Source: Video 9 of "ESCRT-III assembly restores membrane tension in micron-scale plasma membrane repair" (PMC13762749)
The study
The authors wound the epidermis (hyp7, a large multinucleated syncytium) of living young adult C. elegans with a laser, needle or ultrasound, and film how ESCRT-III proteins behave at wounds of different sizes.

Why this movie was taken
It is one of a set of photobleaching (FRAP) recordings made in unwounded epidermis, at small wounds and at large wounds. Here a small (about 1 µm) UV-laser wound was made, and the VPS-32::GFP aggregate at the wound was then photobleached. VPS-32 is the worm CHMP4B, an ESCRT-III subunit, expressed from a single-copy transgene under its own promoter; myr::mKate2 marks the epidermal plasma membrane. Layout: myr::mKate2 top left (magenta in the frames, called red in the caption), VPS-32::GFP top right (green), merge bottom left, bottom right empty. One image every 10 s for about 20 min, 121 frames. The first frame has no clock and is probably pre-bleach; the last reads 00:19:50. The caption says the clock is time after wounding, but it may count from the bleach. Scale bar 10 µm.

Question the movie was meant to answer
Does VPS-32::GFP fluorescence at a small wound change after photobleaching, and if so how fast and how far?

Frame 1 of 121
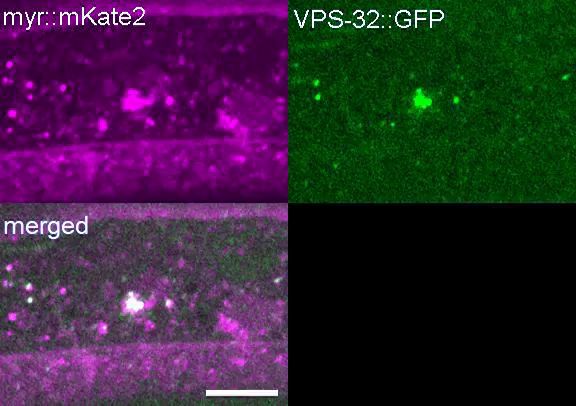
The epidermis, hyp7, has already gathered ESCRT-III at its small laser wound. VPS-32::GFP forms a dense, lobed cluster about 2–3 µm across, while the rest of the syncytium carries only a faint, diffuse signal, probably including soluble subunits. The cluster overlaps a patch of myr::mKate2 that extends somewhat beyond it, so membrane has accumulated there too, perhaps as folded plasma membrane, buds or vesicles delivered to the wound; this resolution cannot separate these.

In other cells, a membrane breach lets in calcium, and ESCRT-III subunits polymerise on the damaged membrane. CHMP4-family proteins, such as VPS-32, form the main filaments, which help constrict and shed damaged membrane, while the ATPase VPS4 pulls subunits out for reuse. The scattered VPS-32 puncta away from the wound, some also carrying myr::mKate2, are probably endosomes, where ESCRT-III normally works.

This is probably the pre-bleach state, so the cluster's brightness is the reference. Bleaching will make its resident VPS-32::GFP dark without removing it. Returning signal would mean that unbleached subunits arrive from the shared cytoplasm, by exchange or by continued net assembly; lasting darkness would suggest a stable polymer or too little available supply. One still frame cannot show which applies.

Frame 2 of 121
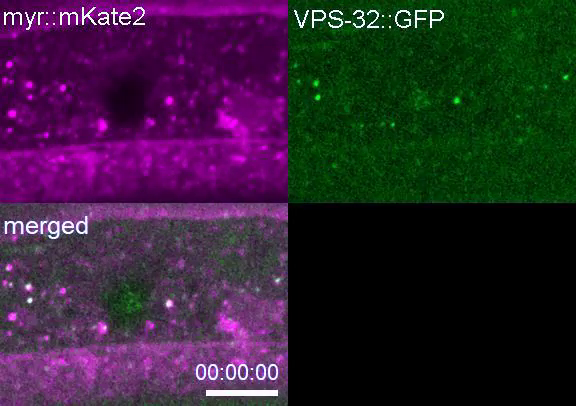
The wound's ESCRT-III has been made dark rather than lost: bleaching has nearly erased the VPS-32::GFP cluster, leaving a faint mottled patch that could be incompletely bleached protein or the first unbleached subunits to return. The myr::mKate2 has also gone dark, in a soft-edged zone about 6–7 µm wide, while a double-labelled punctum about 5 µm from the cluster keeps both signals. Such a local, simultaneous loss fits photobleaching, not disassembly or shedding of the repair site, so the unlabelled-looking polymer and membrane are presumably still there.

The two markers already differ. The diffuse VPS-32::GFP signal shows no comparable hole, probably because soluble subunits refill the zone within seconds, although background fluorescence could contribute. The lipid-anchored myr::mKate2 must spread through membrane or arrive on vesicles, which is slower. The merge therefore looks VPS-32-rich here only because the membrane marker is missing. The clock reads zero at this frame with the cluster already formed before it, so it probably counts from the bleach.

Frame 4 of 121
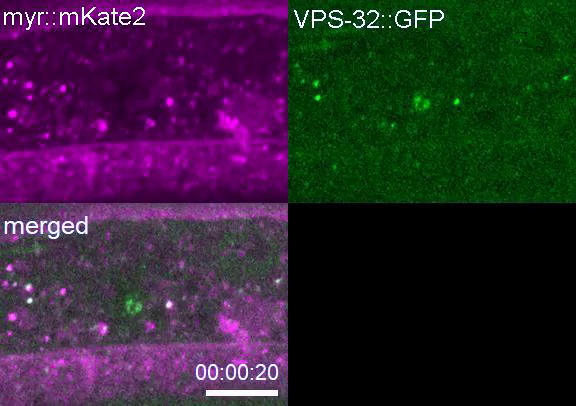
The wound's ESCRT-III is taking up fluorescent subunits again within 20 s of the bleach. VPS-32::GFP has gone from a faint mottle at time zero to a lobed ring about 2 µm across, already recognisable at 10 s and sharper by 20 s, at the original site, with about a quarter of the bleached signal back. Unbleached VPS-32 is probably binding from the shared cytoplasm; the bright punctum nearby stays in place, so its wholesale movement is not the source. VPS4-driven exchange or continued net assembly could each explain the gain; GFP that was only reversibly darkened can also return within seconds (PMC4169462), so it may add to this first step. The dimmer centre might mean that subunits bind mainly around the wound rim, that several small assemblies encircle it, or that the centre was bleached more deeply.

The membrane marker returns more slowly, as expected for a lipid anchor: the plasma membrane around the wound regains only about a quarter of its lost myr::mKate2 by 10 s and a third by 20 s, and a dark zone is still plain. Lateral diffusion from the unbleached membrane fits this, although reversible mKate2 darkening could contribute. The bright membrane patch at the wound is not yet recognisable.

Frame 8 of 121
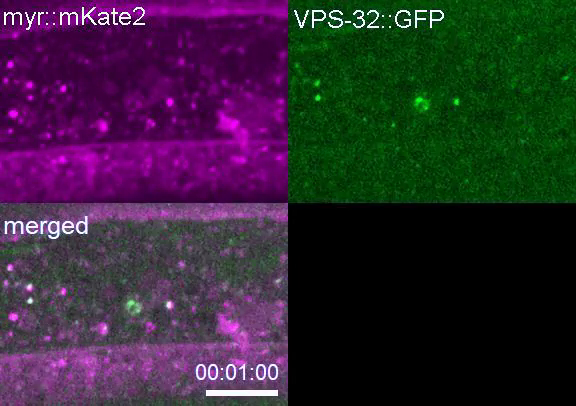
The wound's ESCRT-III keeps gaining fluorescent VPS-32 through the first minute, but more gradually than in the first 20 s. The same lobed ring persists in place, and one lobe on its rim becomes clearly brighter than the rest by 60 s. The cluster therefore probably contains several assemblies that bind subunits at different rates or have different numbers of free sites, rather than one uniform polymer. The centre stays dimmer, so the dense, filled form seen before the bleach has not been restored. The slower gain could mean that quickly exchanging sites refilled first, leaving more stable filaments dark; bleaching by repeated imaging could also hide part of it. Exchange and net growth remain indistinguishable.

The surrounding epidermal membrane has regained only a little over half of its lost myr::mKate2 by 60 s, so lipid-anchored marker is still spreading in. A faint, mottled patch now reappears over the VPS-32 ring, already brighter than the membrane around it though far below its pre-bleach level. The wound's accumulated membrane is therefore not sealed off: labelled molecules reach it by lipid exchange or vesicle delivery.

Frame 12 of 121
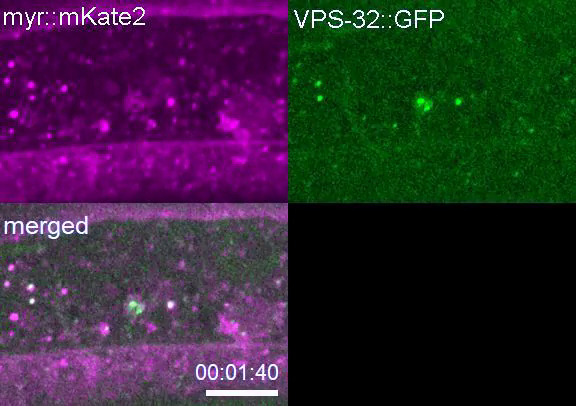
The wound's ESCRT-III goes on gaining fluorescent VPS-32, now mostly at two sites instead of evenly around the ring. The lobe that already led at 60 s stays brightest, while a second, on the opposite side, strengthens gradually and stands out as a compact spot by 100 s; the rest of the ring remains dim. The neighbouring punctum keeps its distance, so it has not moved in, but it too brightens by roughly a fifth, so a slight focus change probably adds to the gain without explaining why two lobes pull ahead. These lobes are probably separate assemblies with more exchanging or growing ends, although filaments gathering within the cluster could look the same.

The wound membrane keeps recovering: the mottled myr::mKate2 patch over the cluster strengthens steadily and by 100 s has regained roughly half of its lost signal. That is slower than in the surrounding membrane, which was half restored by about 40 s, pointing to slow lipid exchange with the patch, delivery by vesicles, or simply more membrane to refill.

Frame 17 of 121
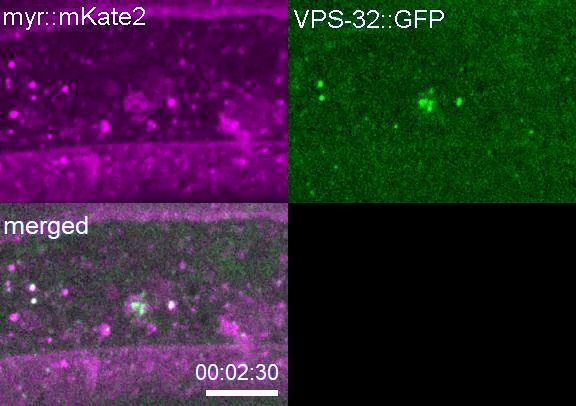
The wound's ESCRT-III goes on taking up fluorescent VPS-32 at much the same pace, while also redistributing it. From 100 to 150 s the recovered share of the bleached signal grows from about two fifths to half, and the leading lobe loses its clear advantage as neighbouring lobes become comparable and fill in between them. A dim extra spot also persists just outside the main group from 110 s onward. Subunits are probably binding at slower sites while early sites approach balance between binding and release, though small rearrangements of filaments or tilting of the cluster could look similar. The two-site pattern I stressed earlier was therefore transient.

The wound membrane is recovering in step: the mottled myr::mKate2 patch persists in every frame and grows more distinct, about 3 µm wide and extending beyond the VPS-32 lobes. This makes a passing focus change an unlikely cause and favours slow lipid exchange or vesicle delivery.

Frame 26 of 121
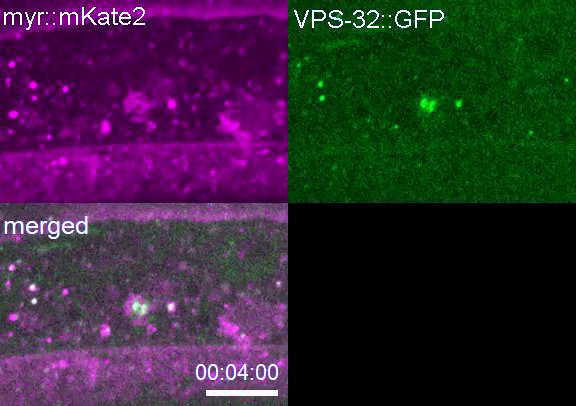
The wound's ESCRT-III is still taking up fluorescent VPS-32. Between 150 and about 190 s the separate lobes brighten and thicken into a compact, heart-shaped pair with a narrow cleft, and afterwards they change little up to 240 s. The neighbouring punctum does not brighten alongside them, which argues for local binding rather than a general rise in signal. Slower sites are probably still exchanging or adding subunits; filaments drawing together could also concentrate the signal, and the images cannot separate these.

The dim outlying spot fades by about 190 s and is no longer distinct by 210 s. It may have disassembled, been shed, merged with the cluster or left the focal plane; no movement into the cluster is resolved.

The myr::mKate2 patch keeps brightening throughout, even after the VPS-32 gain slackens, and by 240 s has regained about 70% of its lost signal. It still reaches beyond the VPS-32 lobes, so ESCRT-III is concentrated on only part of the accumulated wound membrane.

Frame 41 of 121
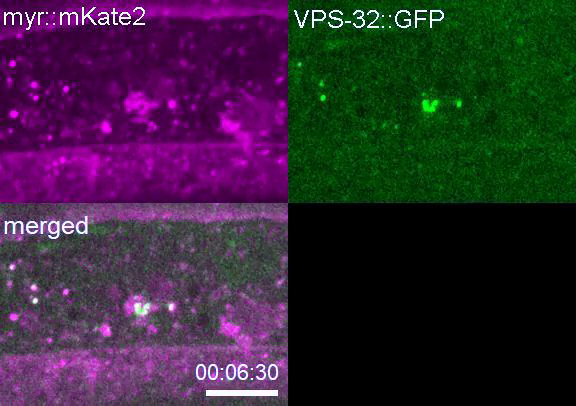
The wound's ESCRT-III is still being remodelled, with only a small net gain in fluorescent VPS-32. Between 240 and about 290 s the cleft between the two lobes fills from one side, joining them into a continuous V- or U-shaped body. Its brightness peaks near 300 s and slips slightly by 390 s together with the neighbouring punctum, so focus or imaging bleach probably explains the slip. Subunits probably bind at the slower sites between lobes, although existing filaments drawing together would look similar.

The recovered body is not centred where the cluster was before the bleach: it now lies about 0.7–0.8 µm nearer the neighbouring punctum, while the membrane patch has shifted only about 0.2 µm. VPS-32 therefore appears to build up preferentially on one side of the wound membrane.

From about 310 s a small, dim VPS-32 spot stands apart at the cluster's edge and persists to 390 s, still over the myr::mKate2 patch. It could be a new assembly, a piece separating from the cluster or a membrane bud; shedding is not shown.

The wound membrane regains more myr::mKate2, in keeping with slow lipid exchange or vesicle delivery. Its tongue toward the neighbouring punctum, present before the bleach, also returns, but stops short of it.

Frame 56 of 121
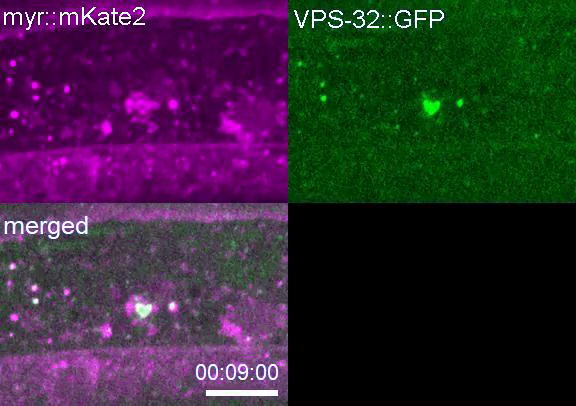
The wound's ESCRT-III is filling in as well as brightening. Fluorescent VPS-32 closes most of the gap between the two arms of the V by about 440–460 s, and by 510–540 s the cluster is a nearly solid, heart-shaped body about 2.3–2.7 µm across. The dense form seen before the bleach is therefore returning, but over minutes, whereas the first ring reappeared within 20 s. The central sites probably exchange subunits slowly or are being newly built; existing filaments packing together could also fill the gap. The neighbouring punctum keeps its distance and brightens modestly, so a small focus change may add to the gain, but it would not by itself fill the gap between the arms.

The small VPS-32 spot at the cluster's edge is no longer clearly separate and leaves only a faint protrusion there, so it gives no evidence of shedding.

The myr::mKate2 patch levels off, having regained about 85% of its lost signal, and still extends beyond the VPS-32. Its tongue toward the punctum persists, but the membrane between tongue and punctum stays near background, so no connection is shown.

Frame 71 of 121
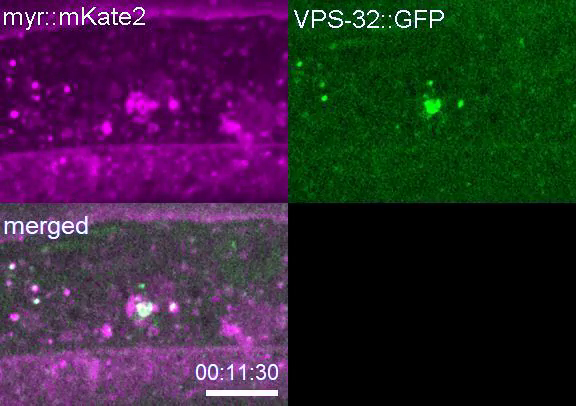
The wound's ESCRT-III has largely settled in its main body, while small VPS-32 assemblies keep changing at its margin. The filled heart-shaped cluster gains little size or brightness from 540 to 690 s, ending slightly rounder. Binding and release of fluorescent subunits may now be close to balance, although the brightest part looks near the display limit, so a slow gain could be hidden.

The faint protrusion I noted earlier strengthens by about 570–590 s into a short arm or spot that stays beside the cluster. Beyond it, weak signal becomes a distinct VPS-32 punctum by 690 s, about 3 µm from the cluster's centre. It carries little obvious myr::mKate2, unlike the neighbouring punctum. It could be an endosome entering the focal plane, a new assembly or a fragment of the cluster; no path outward is resolved, so shedding is not shown.

The myr::mKate2 patch is essentially unchanged, so the wound membrane persists beneath and around the ESCRT-III.

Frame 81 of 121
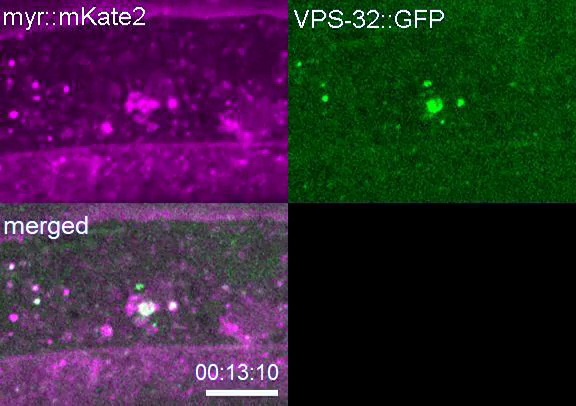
The wound's ESCRT-III stops gaining VPS-32 in its main body and begins to lose it, while small assemblies strengthen around it. The central cluster holds its size and brightness to about 740 s, then loses roughly a fifth of its recovered signal and a similar share of its area by 790 s, becoming rounder as the short arm on its flank fades to a weak remnant. The double-labelled neighbour brightens slightly over the same time, so general bleaching is unlikely; subunits were probably released from the body, although a change in focal plane that favours the neighbour could contribute.

The punctum about 3 µm from the cluster's centre widens from about 710 s and ends brighter, without moving steadily outward. A second, smaller VPS-32 punctum appears on the opposite side by about 710 s, roughly 2.5 µm out, and remains. Neither carries obvious myr::mKate2. Their persistence makes a briefly passing endosome less likely and favours local assembly, perhaps on wound-associated endosomes or membrane carrying little marker; fragments of the cluster remain possible, but no separation is resolved.

The myr::mKate2 patch keeps its overall signal and extent, so the accumulated wound membrane has not visibly been cleared.

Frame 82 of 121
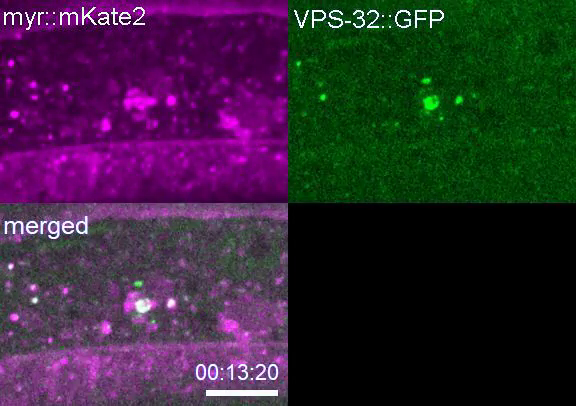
The wound's ESCRT-III shows no clear change in these 10 s, too short a time to tell whether the main body's recent loss of VPS-32 continues. The cluster and both flanking VPS-32 puncta keep their arrangement while the epidermis shifts slightly as a whole, so their small displacement is movement of the animal, not fragments travelling away from the wound.

The cluster looks a little less evenly filled, with a small dim notch toward one edge, and a faint VPS-32 spot appears just beyond the double-labelled neighbouring punctum. The shift probably changed the focal plane slightly, which could produce both, so neither yet shows subunit loss or new assembly; they would need to persist. The myr::mKate2 patch still extends beyond the VPS-32, so the accumulated wound membrane remains in place.

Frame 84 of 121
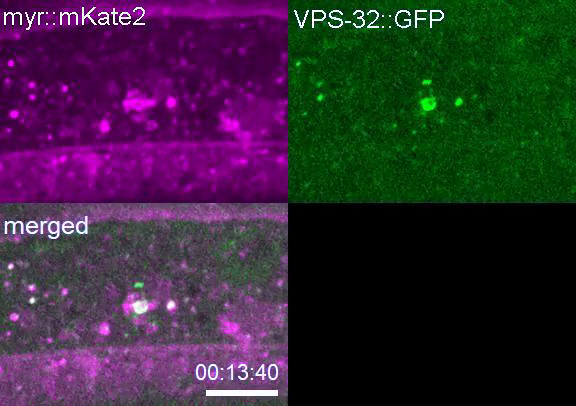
The wound's ESCRT-III stays close to steady state over these 20 s: the main VPS-32::GFP cluster and the larger flanking punctum keep their brightness and arrangement. The small dim notch near the cluster's edge is still there in each frame, so it is less likely to be a momentary focus effect. It may mark a site with little VPS-32, either because subunits left or because the filaments rearranged, but a lasting slight tilt or focus change could still produce it.

The smaller punctum on the opposite flank fades within 10 s and is barely distinct now. My earlier inference that its persistence favoured local assembly is therefore weaker for this punctum; it may have lost subunits or left the focal plane. The faint spot beyond the double-labelled neighbour sharpens briefly and then dims, so it does not establish a new assembly. The myr::mKate2 patch remains, with no sign that the wound membrane has been cleared.

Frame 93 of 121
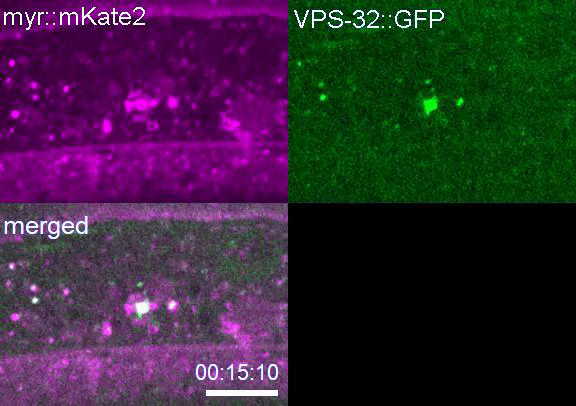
The wound's ESCRT-III main body stays near steady state in size while its filaments or subunits redistribute. The dim notch in the VPS-32::GFP cluster is still visible at 830–850 s but has filled by about 870 s. By 910 s the cluster is compact and more angular, with a short projection on one edge. The notch was therefore no lasting loss of VPS-32; subunits probably bound there or filaments packed closer, although a small tilt could contribute.

The flanking punctum about 3 µm away behaves differently: it narrows from about 850 s and is faint by 910 s, without moving into the cluster. Because the cluster does not dim with it, general bleaching is an unlikely cause. It has probably released subunits, perhaps through VPS4, or is leaving the focal plane. My earlier case for a persistent local assembly there is weaker.

The myr::mKate2 patch still extends beyond the VPS-32, so wound membrane has not visibly been cleared.

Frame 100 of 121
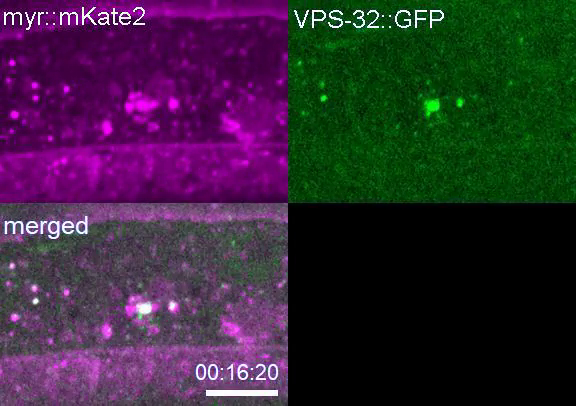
The wound's ESCRT-III slips only slightly from 910 to 980 s. The VPS-32::GFP cluster does not disperse, but its signal edges down by about a tenth while the double-labelled neighbouring punctum holds its brightness, and it now stands well below its maximum at about 700 s. The outline also changes: the angular body becomes slightly rounder, and its corner projection dims into a weak arm, still attached at 980 s. Subunits have probably left that edge or filaments have rearranged, though the change is small enough for a slight tilt to explain it. Release may now slightly outpace binding; with the core near the display limit, this remains a tentative reading.

The small punctum on one flank fades further without moving into or away from the cluster, and weak specks around the wound flicker between frames. This fits subunit release or a focus change and gives no evidence of shedding. The myr::mKate2 patch persists and still reaches beyond the VPS-32, so wound membrane remains although the ESCRT-III signal has passed its peak.

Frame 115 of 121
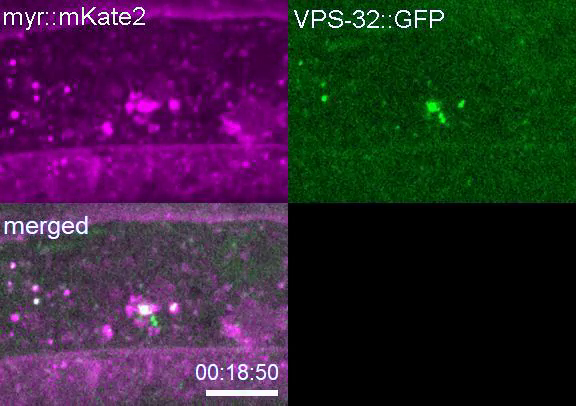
The wound's ESCRT-III builds up VPS-32 at a new site on its margin while the main body contracts. Weak VPS-32::GFP beside the cluster resolves into small spots by about 1050 s, and these brighten in place by 1080–1110 s into a short chain of two, about 2 and 2.5 µm from the cluster's centre, which is still there at 1130 s. Strengthening in place favours subunits assembling locally, or an existing structure rising into focus, over a fragment travelling outward. The chain carries little obvious myr::mKate2, so VPS-32 may be on endosomes or on membrane poor in marker.

The main cluster becomes smaller, rounder and dimmer, losing its weak arm, so the decline that began after about 740 s continues. Its subunits may be feeding the new site, but the double-labelled neighbour also narrows and dims, so focus or imaging bleach could contribute. The wound membrane is not lost with them: the myr::mKate2 patch keeps its total signal, while its brightest part fills in to a dense, elongated core around the VPS-32 body with a distinct lobe beside it. The accumulated membrane is probably compacting rather than being cleared.

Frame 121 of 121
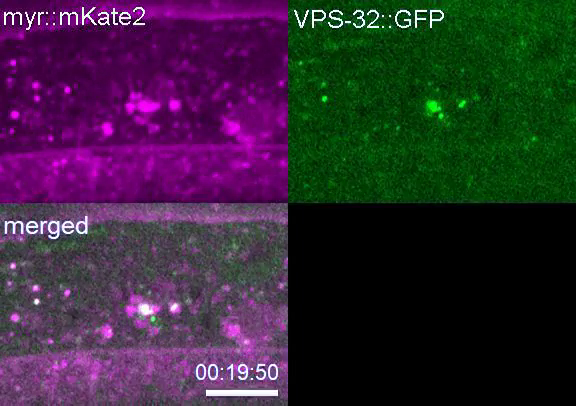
The wound's ESCRT-III keeps its main body while the new site at its margin shrinks. The two VPS-32::GFP spots beside the cluster become one elongated spot by about 1150 s. This spot then shortens from its outer end, leaving a small, dimmer punctum near the original inner position at 1190 s. The cluster and the double-labelled neighbour change little, so general bleaching is unlikely. Outer subunits were probably released, perhaps by VPS4, or the two assemblies merged; a local focus change remains possible. Nothing travels outward, so shedding is still not shown.

Over the whole movie, VPS-32 at this small wound is replaceable: a ring returned within 20 s, half of the eventual recovery came by about 100 s, and the filled cluster reached roughly 80% of its pre-bleach signal at about 9–12 min. It then fell to a little under half by the end. These shares are upper estimates because the pre-bleach cluster exceeds the display range, and exchange cannot be separated from net assembly here. The myr::mKate2 patch persists as a denser core, so wound membrane has not visibly been cleared.

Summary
In hyp7, ESCRT-III holds a small wound site as a cluster whose subunits are replaceable. Before the bleach, VPS-32::GFP forms a dense cluster on accumulated myr::mKate2 membrane. At 0 s the bleach darkens both markers locally. Within 20 s a lobed VPS-32 ring returns at the same place. Its lobes brighten unevenly to about 100 s, form a heart-shaped pair by about 190 s, and fill into a nearly solid body by about 540 s, centred about 0.7 µm to one side of the original cluster. Unbleached subunits probably bind from the shared cytoplasm. The body peaks at about 540–740 s, then loses signal and becomes smaller and rounder to the end, without a matching lasting loss in the neighbouring punctum. Small VPS-32 puncta strengthen and fade around it from about 570 s, without resolved shedding. The surrounding plasma membrane refills gradually, about half by 40 s. The wound's membrane patch reappears faintly by 60 s, is half restored by about 100 s and levels off after 400–500 s. It persists to 1190 s while its brightest part becomes denser, so the accumulated membrane is not visibly cleared.

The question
Yes: VPS-32::GFP at this small wound recovers after photobleaching, quickly at first and to a large extent. Signal is nearly gone at 0 s (frame 2). About a quarter is back by 20 s (frame 4), two fifths by 100 s (frame 12), half by 150 s (frame 17), and roughly 80% at 540–740 s (frames 56–76), giving a half-time of about 100 s. It then falls to a little under half by 1190 s (frame 121). These are upper estimates, because the pre-bleach cluster exceeds the display range. Reversible darkening of GFP could add to the first seconds (PMC4169462), and focus changes and imaging bleach blur the rest. Exchange cannot be separated from net assembly, although CHMP4B at cytokinetic bridges also turns over with a cytoplasmic pool (PMC10445733). In the companion large-wound recording, the bleached part of the aggregate gains quickly but levels off within about 2 min at under half of its pre-bleach signal; one wound of each kind does not establish the difference.

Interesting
1. VPS-32 returns to separate lobes before the dim centre fills. Outer sites may exchange quickly while central filaments are more stable, new polymer may grow inward, or the centre may have been bleached more deeply. The sequence is clear; the cause is uncertain. Super-resolution imaging, bleaching half the cluster, and acute VPS-4 depletion would test it.

2. VPS-32 puncta with little myr::mKate2 strengthen and fade within about 3.5 µm of the wound (frame 84; about 1050–1190 s). They might be wound-associated endosomes, new assemblies or cluster fragments. Similar satellites appear beside an unbleached small wound in a companion movie, so the bleach need not cause them; unwounded epidermis is also full of VPS-32 puncta, so they need not be wound-specific. Fast z-stacks with endosome markers, beside unwounded controls, would help.

3. The wound's membrane patch recovers myr::mKate2 two to three times more slowly than the surrounding membrane, then condenses into a denser core while VPS-32 declines. Restricted lipid exchange, a larger amount of membrane to refill, or vesicle delivery could explain the delay; Golgi-derived membrane gathers with myr::mKate2 at needle wounds in this tissue (PMC10176212). I am moderately confident in the delay; reversible mKate2 darkening could distort early timing. Bleaching the patch with another membrane marker, with and without blocked trafficking, would test it.

